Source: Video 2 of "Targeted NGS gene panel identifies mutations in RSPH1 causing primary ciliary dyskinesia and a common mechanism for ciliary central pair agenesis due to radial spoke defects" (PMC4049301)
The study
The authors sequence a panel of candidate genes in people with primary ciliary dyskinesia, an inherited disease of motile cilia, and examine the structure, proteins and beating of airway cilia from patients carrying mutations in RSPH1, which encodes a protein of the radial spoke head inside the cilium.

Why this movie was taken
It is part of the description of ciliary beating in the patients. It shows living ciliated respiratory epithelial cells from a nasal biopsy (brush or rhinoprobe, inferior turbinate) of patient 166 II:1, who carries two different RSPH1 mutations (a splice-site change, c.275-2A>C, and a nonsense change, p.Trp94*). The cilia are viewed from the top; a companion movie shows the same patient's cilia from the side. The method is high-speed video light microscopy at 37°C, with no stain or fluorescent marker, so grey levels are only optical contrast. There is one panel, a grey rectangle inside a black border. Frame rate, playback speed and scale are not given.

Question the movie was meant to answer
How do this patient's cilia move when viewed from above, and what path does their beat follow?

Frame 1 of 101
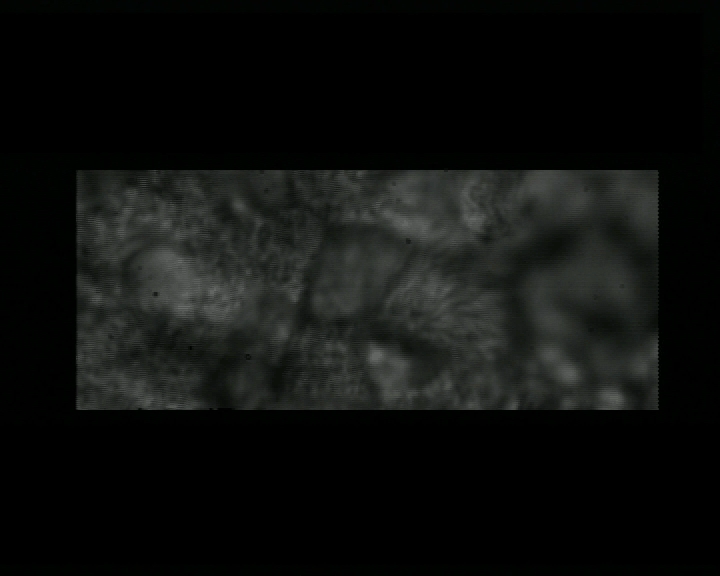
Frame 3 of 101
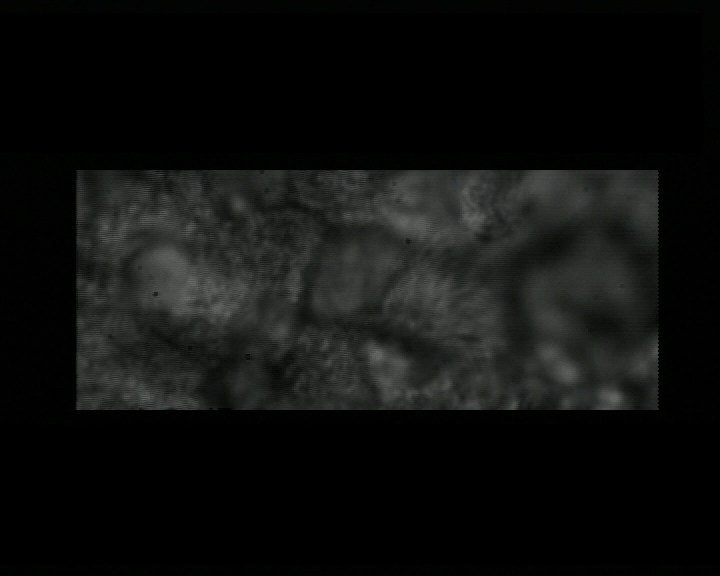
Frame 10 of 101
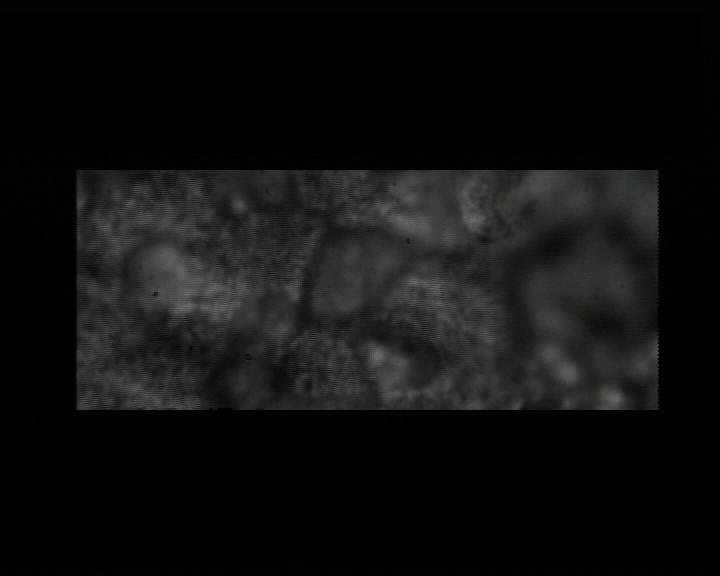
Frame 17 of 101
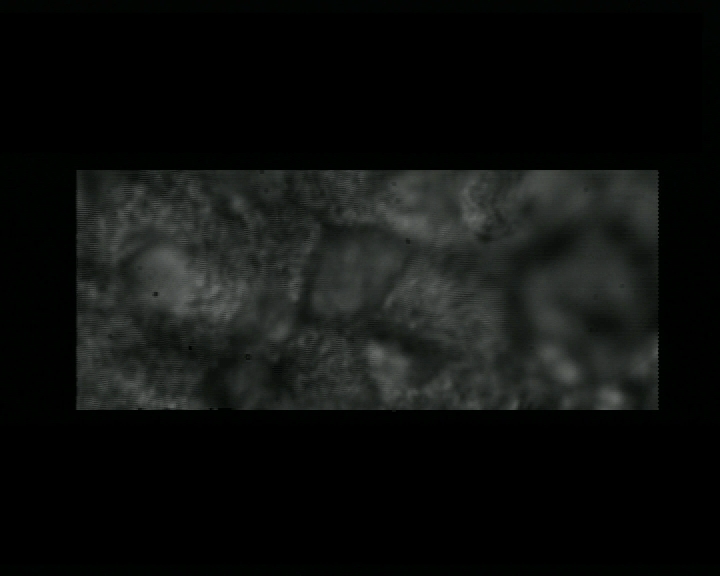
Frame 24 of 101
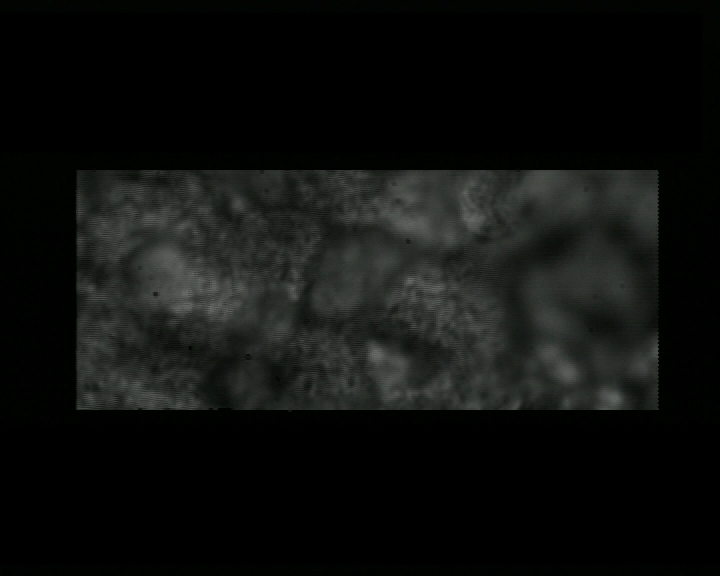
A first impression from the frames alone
Cilia of one cell run through a one-way loop of poses instead of a to-and-fro sweep. Frames: shafts lie crosswise as arches, steepen along the polygonal cell, shorten to end-on speckle, then sweep away from that cell into arches again. The order repeats with no visible reversal (arches near frames 12, 27, 42, 57, 72, 87, 101; end-on entries near 5, 20, 35, 50, 65, 80, 95). The notes record the movement direction turning through a full circle each cycle. Established: radial spokes and the central pair help keep airway strokes nearly planar, and rotation is reported with other spoke-head defects. Inference: scarce RSPH1 leaves dynein activity poorly confined to one plane. An obliquely viewed planar stroke with high and low legs remains possible, because no single tip is followed.

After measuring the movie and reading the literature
Patient's airway cilia circle instead of sweeping
In the one clearly readable tuft of cilia, from a patient with faulty RSPH1, the cilia run one way round a repeating loop and probably circle instead of sweeping back and forth, which is the circular beat the paper already reports.

An airway cilium normally sweeps forward and back close to one plane, a path thought to depend on the radial spokes and the central pair of microtubules. The first reader saw one obliquely viewed tuft in this RSPH1 patient go through a one-way loop. The loop is there. That it is a true circle is likely, not proven: no tip could be followed, and the paper has no control view from above.

In this tuft, shafts lie across as arches, steepen along the neighbouring polygonal cell, shorten into speckle and sweep out into arches again. The cycle takes 14.85 frames, and in the basal half every step runs in one sense for 6.7 turns. Forward matching of cycles scores 0.61; reversed matching never exceeds 0.09, though the same frames rearranged to-and-fro score 1.0.

One-way order alone does not prove a circle, because a normal stroke also has different forward and return shapes. So I asked whether the direction of image motion turns. It turns counter-clockwise on screen in 40 of 41 overlapping tiles, though only 9 pass a stricter shuffle test. The rotary ratio is -0.55 to -0.77 in the basal half, where 0 is a line and 1 a circle. Motion at the far edge looks nearly linear. In simulations, 15 of 24 cone-shaped beats matched this strength in all three patches, against 2 of 144 planar beats. Those 2 needed a strongly bent return stroke, unlike the mostly stiff cilia the paper describes. I put a non-planar beat in this tuft at about 75%.

It does not clearly repeat. No other tuft here can be read. In S4, the second patient from above, 84 of 278 tiles turn, in both senses, and 194 do not. S1, S3 and S5 are side views.

The paper already says this: regions of circular beating from above in both patients, citing this movie, explained by loss of spoke heads and the central pair. Reduced RSPH1 and reduced RSPH4A and RSPH9 fit that cause, but the movie does not test it. Rotation is also reported in RSPH4A patients and Rsph4a-null mice.

What I add is a measurement of one tuft. Its turning sense cannot be compared with the clockwise mouse trachea, since viewing side and image flips are unknown. The finding is real and is the source paper's own result.

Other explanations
1. Planar, asymmetric stroke seen obliquely (high and low legs): about 0.17. My first five planar simulations gave at most 0.09, which was too favourable. Over 144 settings the median was about 0.2 and the maximum 0.65-0.75; 11 reached 0.55 in at least one patch, 2 in all three. So it is disfavoured, not excluded.
2. Nearly planar stroke with an ordinary sideways swing of the return stroke: about 0.06; needs the missing control top view.
3. Artefact of measuring shaft motion, or of a wave across the tuft: about 0.02. A known line returned 0.00; the planar runs in a check include a wave, and mostly stay low. Focus adds to the bright speckle pose.
4. Drift, splicing, flicker: rejected; static area rotary components 0.027 and 0.026 cancel, brightness steady.

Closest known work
Nearest: PMC4049301 (source, passages opened): same movie, same finding, same explanation, in words. Left as new: only a measurement of one tuft.
PMC7147805 (opened): Rsph4a-null mouse trachea cilia rotate clockwise, wild type planar; oviduct cilia anti-clockwise in 27%; says circular motion is seen in human RSPH1, RSPH4A and RSPH9 patients. Differs: mouse, another gene of the same head.
PMC9257073 (opened): rotational nasal cilia at normal frequency in RSPH4A patients, planar in a control. Differs: gene.
PMC9915723 (opened): review; rotational movement in RSPH4A and other RSPH genes.
PMC9981940 and PMC3308995 (opened; none of my rotation words matched).
Castleman 2009, PMC2668031: not in the open collection.

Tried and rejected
Rotation map of the whole field: outside the clear tuft nothing exceeds static background. First scan of the other movies returned nothing; the second capped the period at 20 frames and missed S4's slower cycle, replaced in a check. Recurrence tests in S1, S3 and S5 picked unusable periods and are not used; in S4 they gave forward and reversed scores of similar size, so they do not show one-way order there. Swing of shaft axis rejected as a planarity test, since tilted planar simulations also swing. My first claim that planar strokes give at most 0.09 was withdrawn after a check. Single-tip tracking not attempted: tips are lost in the speckle pose.

